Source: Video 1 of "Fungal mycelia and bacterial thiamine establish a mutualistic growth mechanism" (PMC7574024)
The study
The authors grow the filamentous fungus Aspergillus nidulans together with the bacterium Bacillus subtilis and use live imaging, genetics, transcriptomics and mass spectrometry to ask how the two organisms affect each other in space and in metabolism.

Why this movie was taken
It is part of the basic description of the co-culture on minimal-medium agar, without a mutant comparison. The bacteria express the green fluorescent protein ZsGreen, which marks the cells and does not report their physiology. The fungus is unlabelled; its hyphae are shown by DIC in the first image, and the later images show green fluorescence. The caption describes a sequence of three movies, five images/s, total 30 s. The file has about 440 frames, so it probably holds three clips of about 30 s each, with the printed clock (seconds) restarting; this is inferred, and a DIC image may open each clip. Single view, scale bar 50 µm.

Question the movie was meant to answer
What do individual bacteria do over about 30 s, and how do their positions relate to the hyphae seen in DIC?

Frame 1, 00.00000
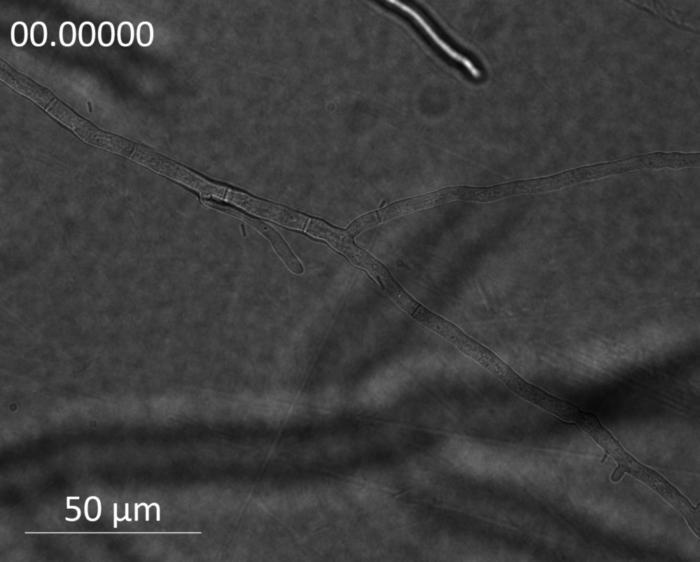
Two organisms share a moist agar surface here: *Aspergillus nidulans*, a mycelium of branching tubes, and *Bacillus subtilis*, single rod cells. The hyphae, about 5 µm wide, are divided by cross-walls (septa), several of which are visible. In this fungus septa normally keep a central pore, so neighbouring compartments can share cytoplasm. Hyphae extend at their tips, where vesicles deliver membrane and wall material, usually at about a micrometre or less per minute, so over 30 s the mycelium should be a nearly fixed scaffold. *B. subtilis* can swim with rotating flagella at tens of micrometres per second if it has enough liquid. In other fungal-bacterial pairs, bacteria swim through the liquid layer on hyphae and so travel over surfaces they could not otherwise cross (PMC5780524). The clip tests whether bacteria here move, and whether they follow hyphae.

At the start, the main hypha looks intact, with granular cytoplasm, a long side branch, a shorter round-tipped one and a small stub that is probably a young branch. Five distinct rods about 2-4 µm long, probably *B. subtilis*, lie against or within a few micrometres of the hyphae: beside the short branch, at the side-branch septum, on the main hypha's flank below the fork, beside the stub and just off the far stretch of the main hypha. The open agar has none clearly in focus. This suggests association, but one DIC image cannot separate attached, stationary and swimming cells, and ZsGreen is not yet shown.

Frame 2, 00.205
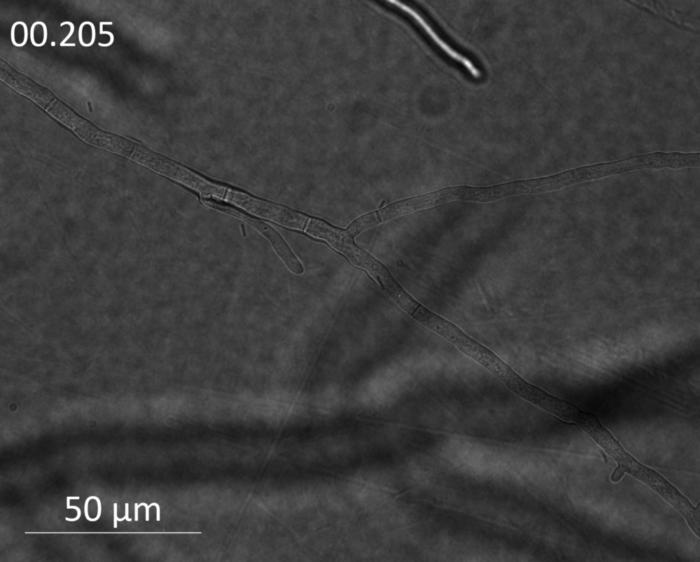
Three bacterial behaviours already differ along one mycelium. A thin rod now lies along the flank of the main hypha next to a septum, while the same wall a few micrometres farther toward the fork loses a faint edge that was there before. This is probably a bacterium that slid along the wall by about 3-5 µm in 0.2 s, or roughly 15-25 µm/s, which is the pace of flagellar swimming and would need liquid at the wall. A cell coming into focus could look similar, so speed from this one step is uncertain.

The rod beside the stub pivots by something like 45° without leaving its place, so it is not glued along its length; it may be tethered at one point or turning in a small pocket of liquid. The remaining rods, beside the short branch, at the side-branch septum, on the main hypha's flank below the fork and just off the far stretch, keep both position and angle. A *B. subtilis* cell swimming at 20 µm/s would have covered about 4 µm, so these are not swimming now. They are probably held by the agar surface or a very thin film, though the interval is too short to rule out slow drift.

The hyphae, septa and branch tips are unchanged, as expected for growth this slow.

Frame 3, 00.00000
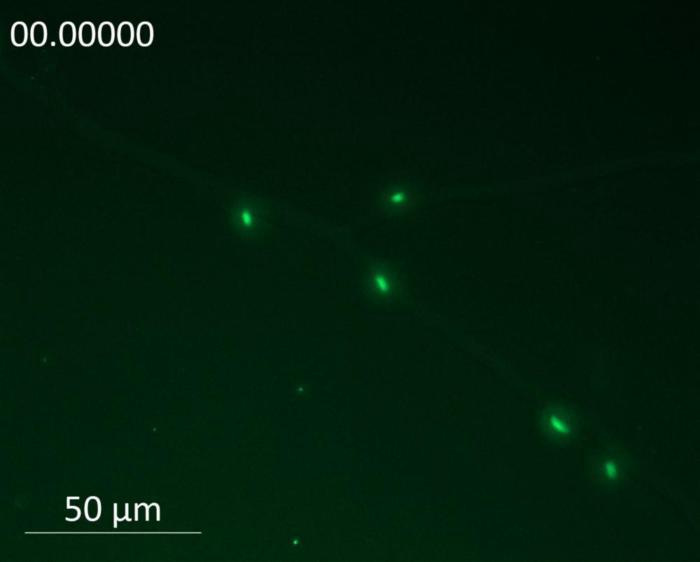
The bacteria are concentrated along the mycelium. All five clearly ZsGreen-positive *B. subtilis* lie on or within a few micrometres of the hyphae seen in DIC, and the open agar holds only small, dim spots that cannot be assigned to cells. Because hyphae cover little of the surface, this favours real association, probably in liquid held along the walls; attraction to nutrients leaking from the fungus is another possibility. Bacteria outside the focal plane could be missed.

One cell matches the rod on the main hypha's flank below the fork, in both place and angle, so this bacterium was probably held there throughout. Cells near the short branch, the side-branch septum and the stub sit 3-4 µm from the DIC rods, which suggests that those rods were not firmly held. The thin profile beside the far septum has no ZsGreen counterpart, as expected if it was a swimmer that moved on. The rod off the upper hypha has none either and may have left. A fifth cell lies beside the main hypha where DIC showed no rod, so it probably arrived in between. The clock has restarted and the delay is unknown, so no speed follows.

The unlabelled hyphae glow faintly, probably from autofluorescence.

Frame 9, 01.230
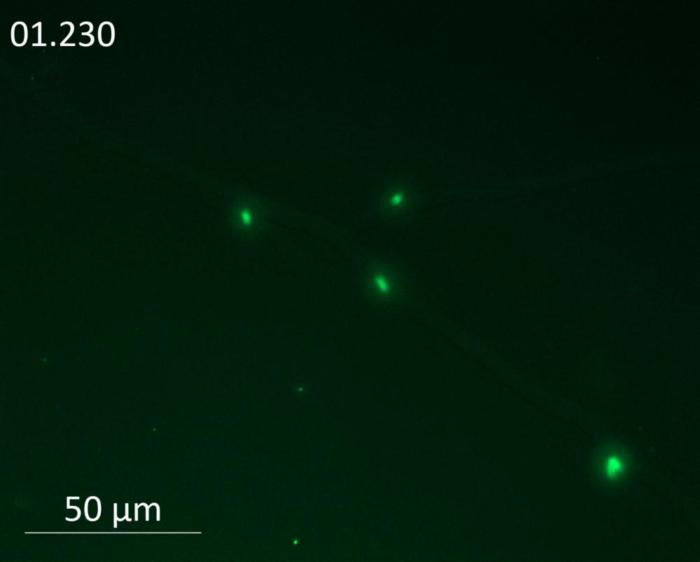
One *B. subtilis* cell is swimming along the main hypha, the first clear evidence that enough liquid lies beside the wall for flagellar motion. It covers roughly 19 µm in 1.23 s, about 15 µm/s on average, keeping within a few micrometres of the fungal flank. It starts slowly while its body swings through different angles, then speeds up to perhaps 25 µm/s before reaching a nearly stationary neighbour. Directed travel past unmoved cells argues against diffusion or bulk flow; the turning probably reflects body wobble or wall contacts, and movement during the exposure could add to its curved outline.

The two ZsGreen signals now overlap, so the drop from five signals to four is not a lost bacterium. Whether they touch, stick or merely pass is unresolved.

The other three cells hold position, though the one by the side branch turns slightly, suggesting loose confinement or tethering. Neighbours on the same mycelium thus differ in motility, while the hyphae remain a fixed guide.

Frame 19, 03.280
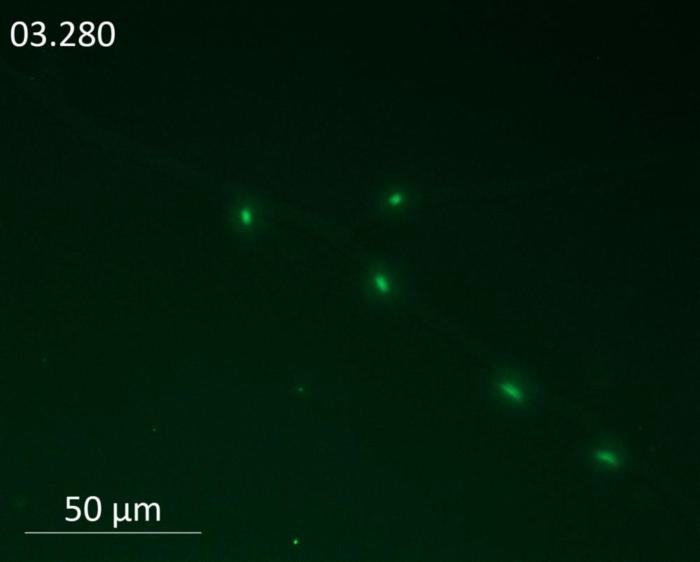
The two overlapping *B. subtilis* cells separate, so their meeting did not produce lasting adhesion. One swims away alongside the main hypha, toward the resident on its flank below the fork. It travels about 36 µm in 2.05 s, holds roughly 25-28 µm/s at first, then slows to about 5 µm/s while staying within a few micrometres of the fungal wall. Its body lies roughly along the hypha, which fits a wall-side liquid film guiding flagellar swimming. The slowing could reflect a thinner film, wall contact or a tumble.

The overlap hides which cell left. If it was the earlier arrival, its departure followed a brief stop; *B. subtilis* blocked by obstacles can reverse by moving its flagellar bundle to the opposite pole.

The remaining cell wobbles in place, then swings toward the hyphal axis and shifts about 3 µm late on. It is therefore not firmly glued; it may be loosely tethered or starting to swim. The other three cells scarcely move, so nearby swimming is not carrying them along in a general flow.

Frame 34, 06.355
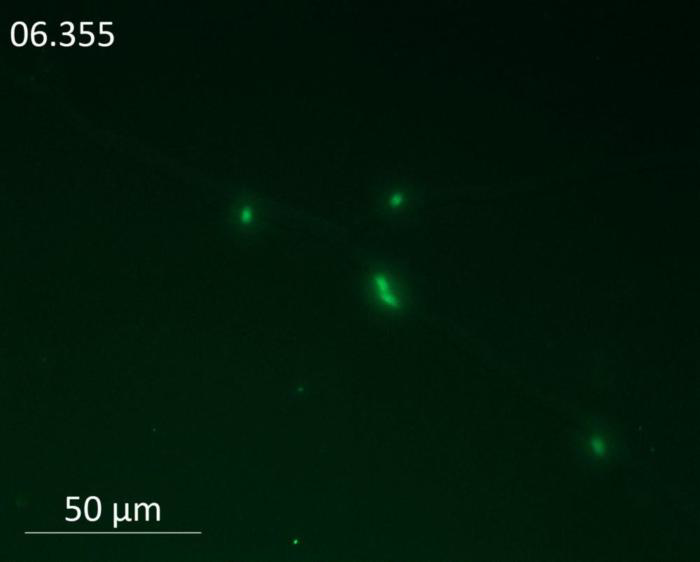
A *B. subtilis* cell completes a journey between two neighbours along the main hypha, which supports a continuous swimmable route beside the wall. It covers about 43 µm in 3.1 s with a changing pace: roughly 15-20 µm/s for the first second, 5-8 µm/s for the next, then back to 15-20 µm/s. Because it recovers speed in the same direction, the slow stretch was probably a temporary drag from a thinner film or wall contact, or a brief flagellar disturbance, rather than lasting attachment.

It ends against the resident on the main hypha's flank below the fork, the two angled almost end to end. This doublet is an encounter, not a division. The resident is barely displaced, so it is probably held; a narrow liquid lane would make such meetings frequent without any attraction between bacteria. Adhesion remains untested.

The cell left behind shifts about 4 µm early, then pivots with little net travel, fitting loose tethering or confinement. The other two ZsGreen-marked cells stay essentially in place.

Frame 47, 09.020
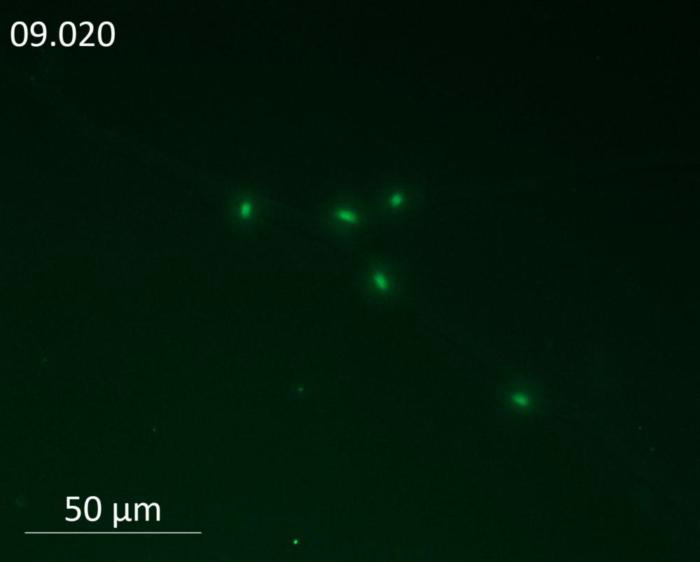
The arriving *B. subtilis* swims past the flank resident without sticking. It draws level with it, then continues past the fork along the main hypha at about 17-26 µm/s while the resident stays put. About 14 µm short of the cell beside the short branch, in the angle between that branch and the main hypha, it changes course. It turns back, crosses the hypha's line with its body angled across it, and ends in the fork between main hypha and side branch, slowing to about 12 µm/s. This could be a tumble, or a reversal forced by thinning liquid or by the wall of the short branch. The crossing suggests that swimmable liquid connects both flanks over or under the hypha, so the mycelium guides swimmers without confining them to one side.

The cell that had been pivoting near the stub now travels too, about 25 µm in 2.7 s, following the same wall at roughly 10 µm/s and slowing at the end. Its earlier hold was therefore temporary. The three remaining cells barely move, so bulk flow still does not explain the travel.

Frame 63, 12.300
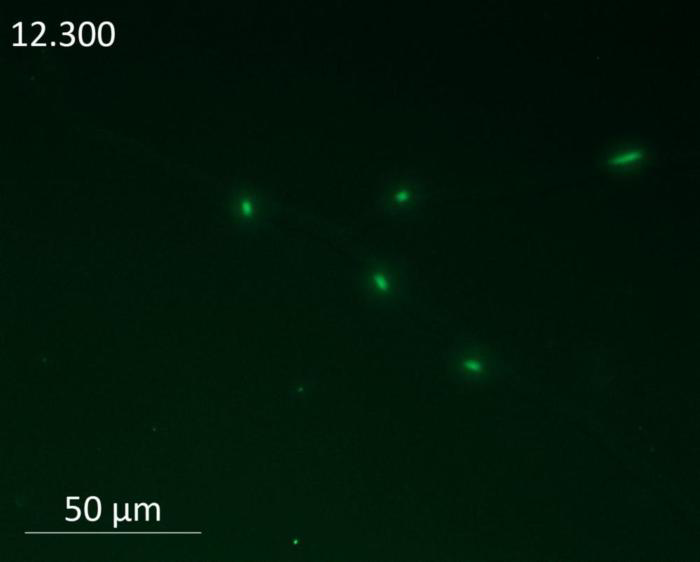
The *B. subtilis* swimmer leaves the main hypha and takes the side branch, so the swimmable liquid route continues through the fork and the mycelium acts as a branched track. It covers about 81 µm in 3.3 s, holding roughly 22-28 µm/s along the faint line of the branch. This steadiness suggests an evenly wet stretch and continuous flagellar drive; its streak-like body is partly motion during the exposure.

It overlaps the cell near the branch base, then separates. The steady pace and the resident's unchanged compact shape suggest the same swimmer continued. The resident shifts about 3 µm in the swimmer's direction, then creeps partway back. A contact push or swimmer's wake acting on a loosely tethered or confined cell would explain this.

The second traveller follows the main hypha more slowly and unevenly, about 17 µm at an average of 5 µm/s. It probably meets more drag, from a thinner film or wall contact, or has weaker thrust. The other two cells barely move, so motility still differs between neighbours.

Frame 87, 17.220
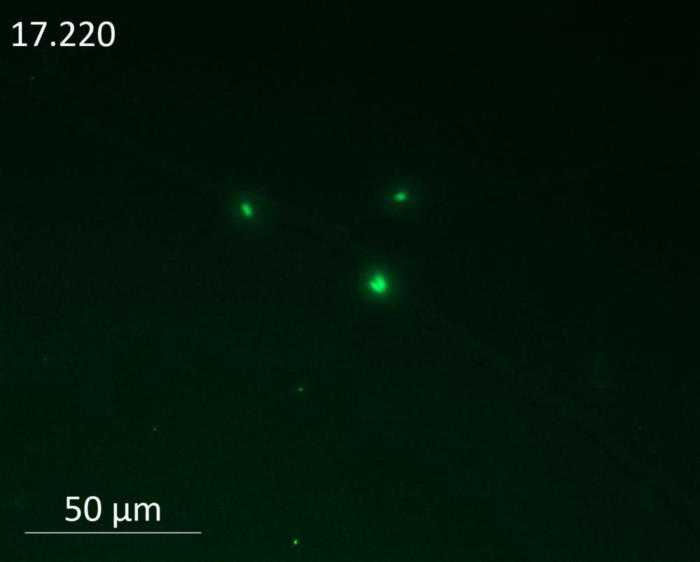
A second *B. subtilis* cell completes the same wall-side route as the first swimmer, so the main hypha is being reused as a track. It covers about 36 µm in 4.9 s, starting at 4-5 µm/s and reaching 8-10 µm/s over the second half. This recovery makes permanently weak thrust less likely; locally changing drag fits better, since the first swimmer also slowed partway along this route.

The traveller meets the flank resident end to end, then slides beside it, forming a V-shaped pair. The brighter signal is two ZsGreen-filled bodies overlapping, not increased expression or division. The resident stays put until contact. Convergence on the same cell can come from a narrow liquid lane without attraction, and whether they adhere remains open.

The first swimmer slows to about 12 µm/s on the side branch, then disappears near the edge of view, probably by swimming out. The branch-base cell stays in place, while the cell beside the short branch pivots slightly.

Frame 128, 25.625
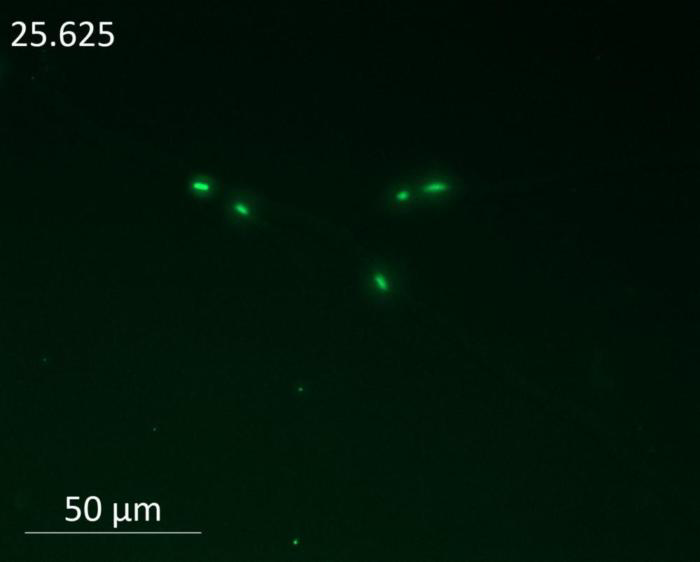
The pair at the flank resident's station separates, so the *B. subtilis* cells did not adhere. One cell, probably the traveller, continues past the fork along the main hypha for about 57 µm in 8.4 s. It starts near 9 µm/s, slows to 4-5 µm/s about 14-18 µm before the cell beside the short branch, where its body also swings, then recovers to 6-7 µm/s, overlaps that cell for about 2 s and slides past it. The first swimmer turned back near this spot, so a local pinch in the film or a wall contact may raise drag there. The route continues, though, so thinning liquid need not have forced that reversal. The passed cell turns toward the hyphal axis but stays behind, consistent with contact against a loosely tethered body.

A ZsGreen-marked swimmer enters along the side branch and heads for the fork. It nearly stops for about a second, even slipping back slightly, before recovering to 20-29 µm/s, so its halt was not a lasting loss of thrust. It may be the first swimmer returning, or another cell. Two-way traffic past nearly fixed neighbours further supports self-propulsion along a shared hyphal track rather than bulk flow.

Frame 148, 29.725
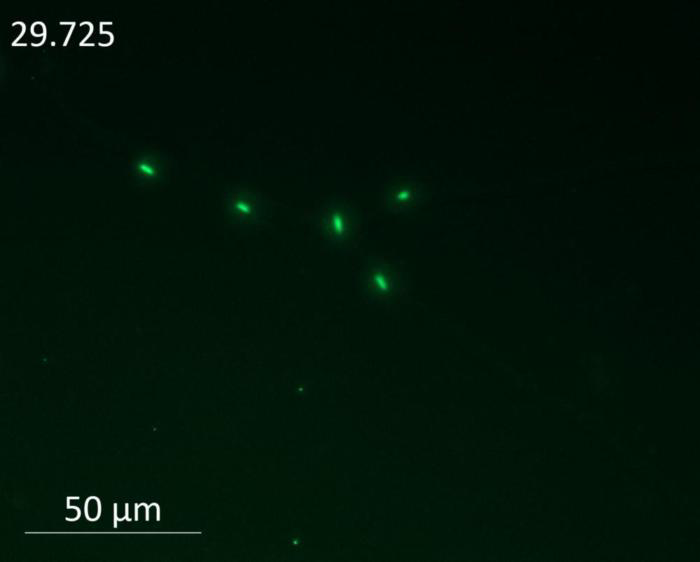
The returning *B. subtilis* swimmer reaches the fork and stalls, showing that the hyphal track does not carry cells at a steady pace. It slides past the branch-base cell at roughly 10-17 µm/s and continues at 8-10 µm/s to the junction. There it holds position for about 0.8 s with its body near the axis of the main hypha, then swings steeply and shifts about 3 µm toward the flank resident. This is probably reorientation after wall contact, or a tumble; too little follows to tell whether it has chosen a direction.

The branch-base cell stays put this time, so passing swimmers do not always displace it. Its immobility also shows that this encounter led to neither sticking nor dragging.

The other traveller advances about 16 µm beyond the cell beside the short branch, slowing from 4-6 to about 3 µm/s as its body rocks, probably against higher local drag. That cell and the flank resident hardly move. Five cells are again visible, which fits the first swimmer having returned but does not prove it.

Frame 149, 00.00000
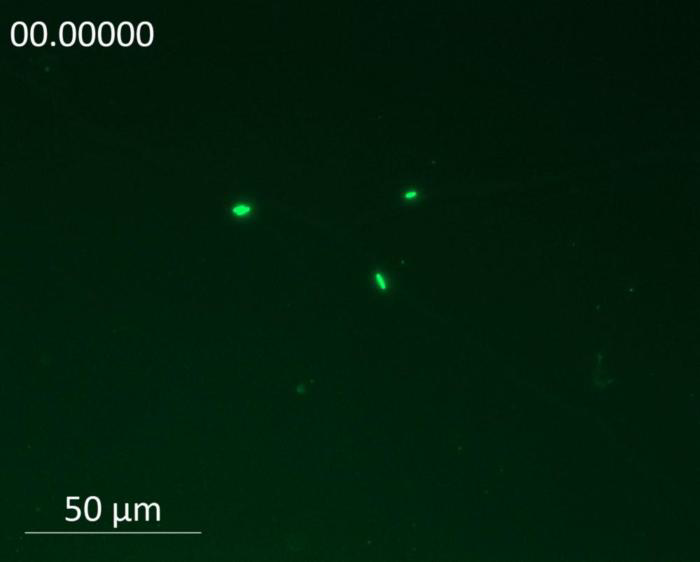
The resident *B. subtilis* cells keep their stations between recordings while the free swimmers come and go, so two modes of life coexist on the same hyphal track. The clock has restarted after an unknown delay, but this is evidently the same field. The flank resident lies in the same place at nearly the same angle, and the branch-base cell sits only about 2 µm farther along the side branch. Both are probably the same individuals, confined by a thin film or tethered to the surface.

Neither the swimmer stalled at the fork nor the traveller farther along the main hypha remains where it was. The signal at the station beside the short branch is now broader, probably two ZsGreen-filled bodies lying side by side. One swimmer may have returned there, and the other probably left view, but identities cannot be carried across the gap. Brighter, sharper cells on a brighter background suggest changed focus or exposure, not increased expression.

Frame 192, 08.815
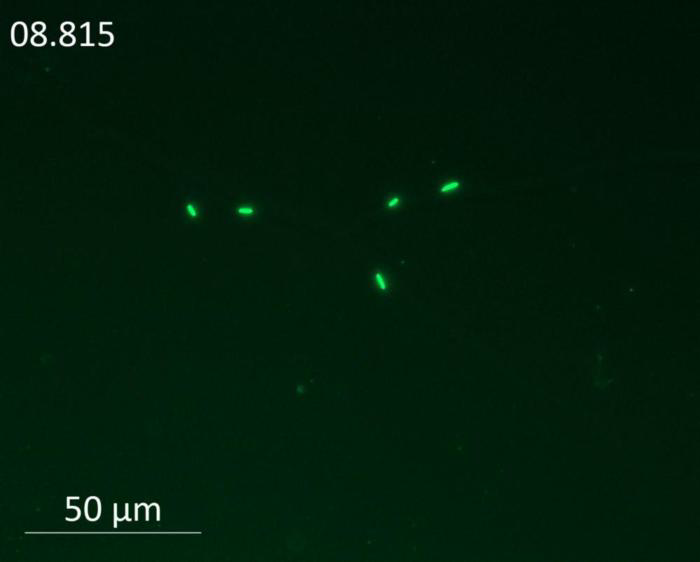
The broad signal beside the short branch resolves into two separate *B. subtilis* cells, confirming side-by-side bodies that did not adhere permanently. They stay together for about 4 s, then one slides past the other end to end and leaves along the main hypha's flank, away from the fork. It advances about 11 µm at only 2-3 µm/s while its body swings steeply. The previous traveller slowed and rocked on this same stretch, so high local drag from a thin film or wall contact is the likelier cause.

Another swimmer enters along the side branch and covers about 67 µm in 5.9 s toward the fork in an uneven run. It comes in at 15-20 µm/s, nearly halts for a moment, creeps at 6-8 µm/s for about 2.5 s, then surges to 20-24 µm/s before easing to 8-10 µm/s near the branch base. The earlier inbound swimmer stalled on the same stretch, so drag may be locally high there; recovery to full speed means the slowdown is not a permanently weak cell.

The branch-base cell creeps about 5 µm toward the fork before the swimmer reaches it, so contact is not needed. That argues against a fixed tether; weak propulsion or slow film movement would fit. The flank resident stays still.

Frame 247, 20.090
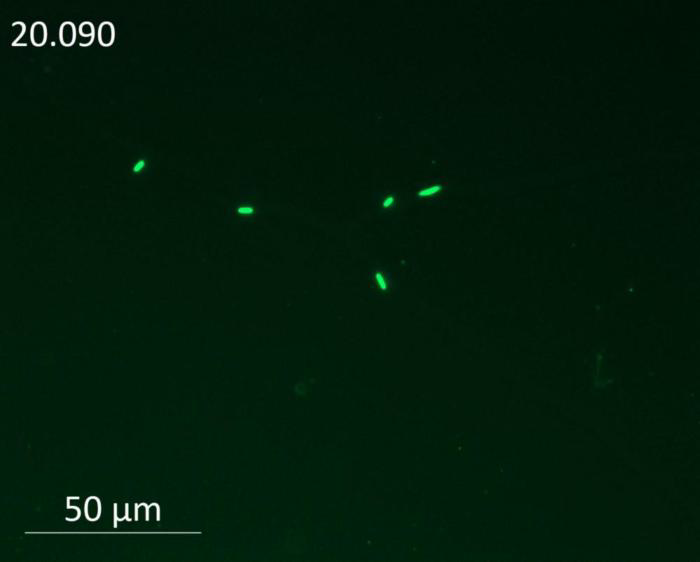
A *B. subtilis* swimmer makes a round trip through the fork, showing that one cell can travel the hyphal track in both directions. Recognisable by its long profile, it overlaps the branch-base cell for over a second without sticking, rounds the fork at about 9 µm/s and speeds up to 16-20 µm/s along the main hypha. About 12 µm from the cell beside the short branch, on the opposite flank of the hypha, it stops for about 0.8 s while its body swings through more than a right angle, as in a tumble or a flagellar reorientation after wall contact. It then returns at 10-15 µm/s, slows again to 8-10 µm/s around the fork and passes the branch-base cell onto the side branch. Slowing at the fork in both directions points to extra drag or steering there, while the return shows that thrust recovered after the turn.

The slower traveller pivots with little progress for about 5 s, then advances roughly 20 µm along the main hypha, peaking near 5 µm/s. Its hold was therefore temporary. It speeds up around the time the swimmer turns nearby; a push from the swimmer's wake is possible but unproven. The branch-base cell rotates and shifts only 1-2 µm, while the other two stay still.

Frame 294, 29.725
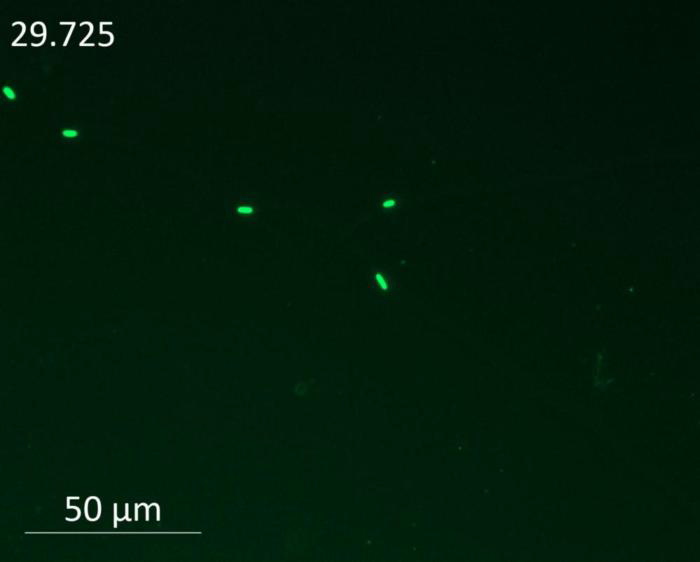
The *B. subtilis* round-trip swimmer keeps a steady pace and leaves along the side branch, so its turn cost it no lasting thrust. It covers about 55 µm in 3.3 s at roughly 17 µm/s, faster than its 9-12 µm/s return through the fork, then is gone by 25 s, probably out of view. Drag is therefore probably higher around the fork than on the open branch.

The slow traveller again alternates between near-pause and advance: about 1-1.5 µm/s until 25 s while its body swings, then 2.5-4 µm/s along the main hypha. This speed-up occurs with no other visible swimmer nearby, so the wake push I suggested earlier is not needed; intermittent escape from a thin film or wall contact fits better.

A fifth ZsGreen-marked cell appears ahead of it near the edge, probably a new arrival; its direction is unknown. The branch-base cell turns toward the branch axis without travelling, and the other two residents stay put, so motility still differs between neighbours.

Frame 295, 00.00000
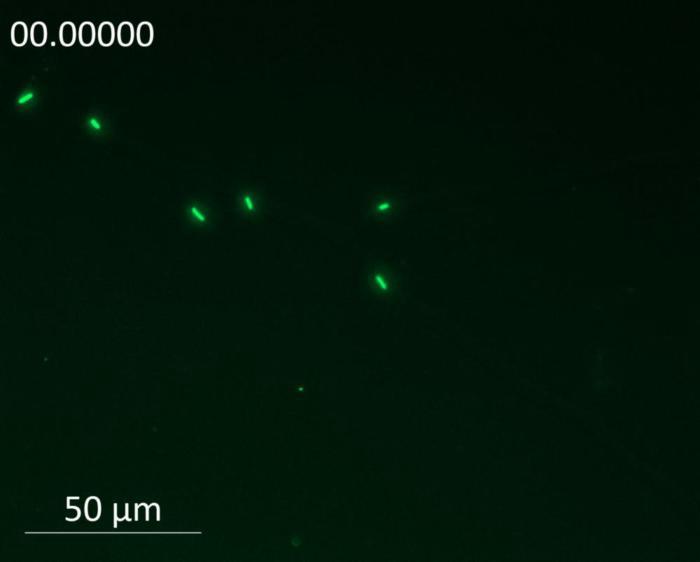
The resident *B. subtilis* cells again hold their stations across a break of unknown length, while the more mobile cells redistribute along the hyphal track. The flank resident keeps its position and nearly its angle, and the branch-base cell, probably the same individual, lies about 2 µm closer to the fork. Such persistence beside active traffic fits local confinement or loose tethering better than a brief pause between runs. The station beside the short branch is still occupied, but by a cell turned steeply and about 2 µm away, so it is either the pivoting resident or a replacement.

Six ZsGreen-marked cells are now visible. The extra, long cell lies about 14 µm beyond that station, only 3-4 µm from the fungal wall at the base of the short branch seen in DIC, so it too sits on the hyphal track. The two farthest cells could be the slow traveller and late arrival, shifted 5-8 µm, but identities and speeds cannot cross the gap. Thinner, haloed profiles probably reflect focus or exposure, not expression.

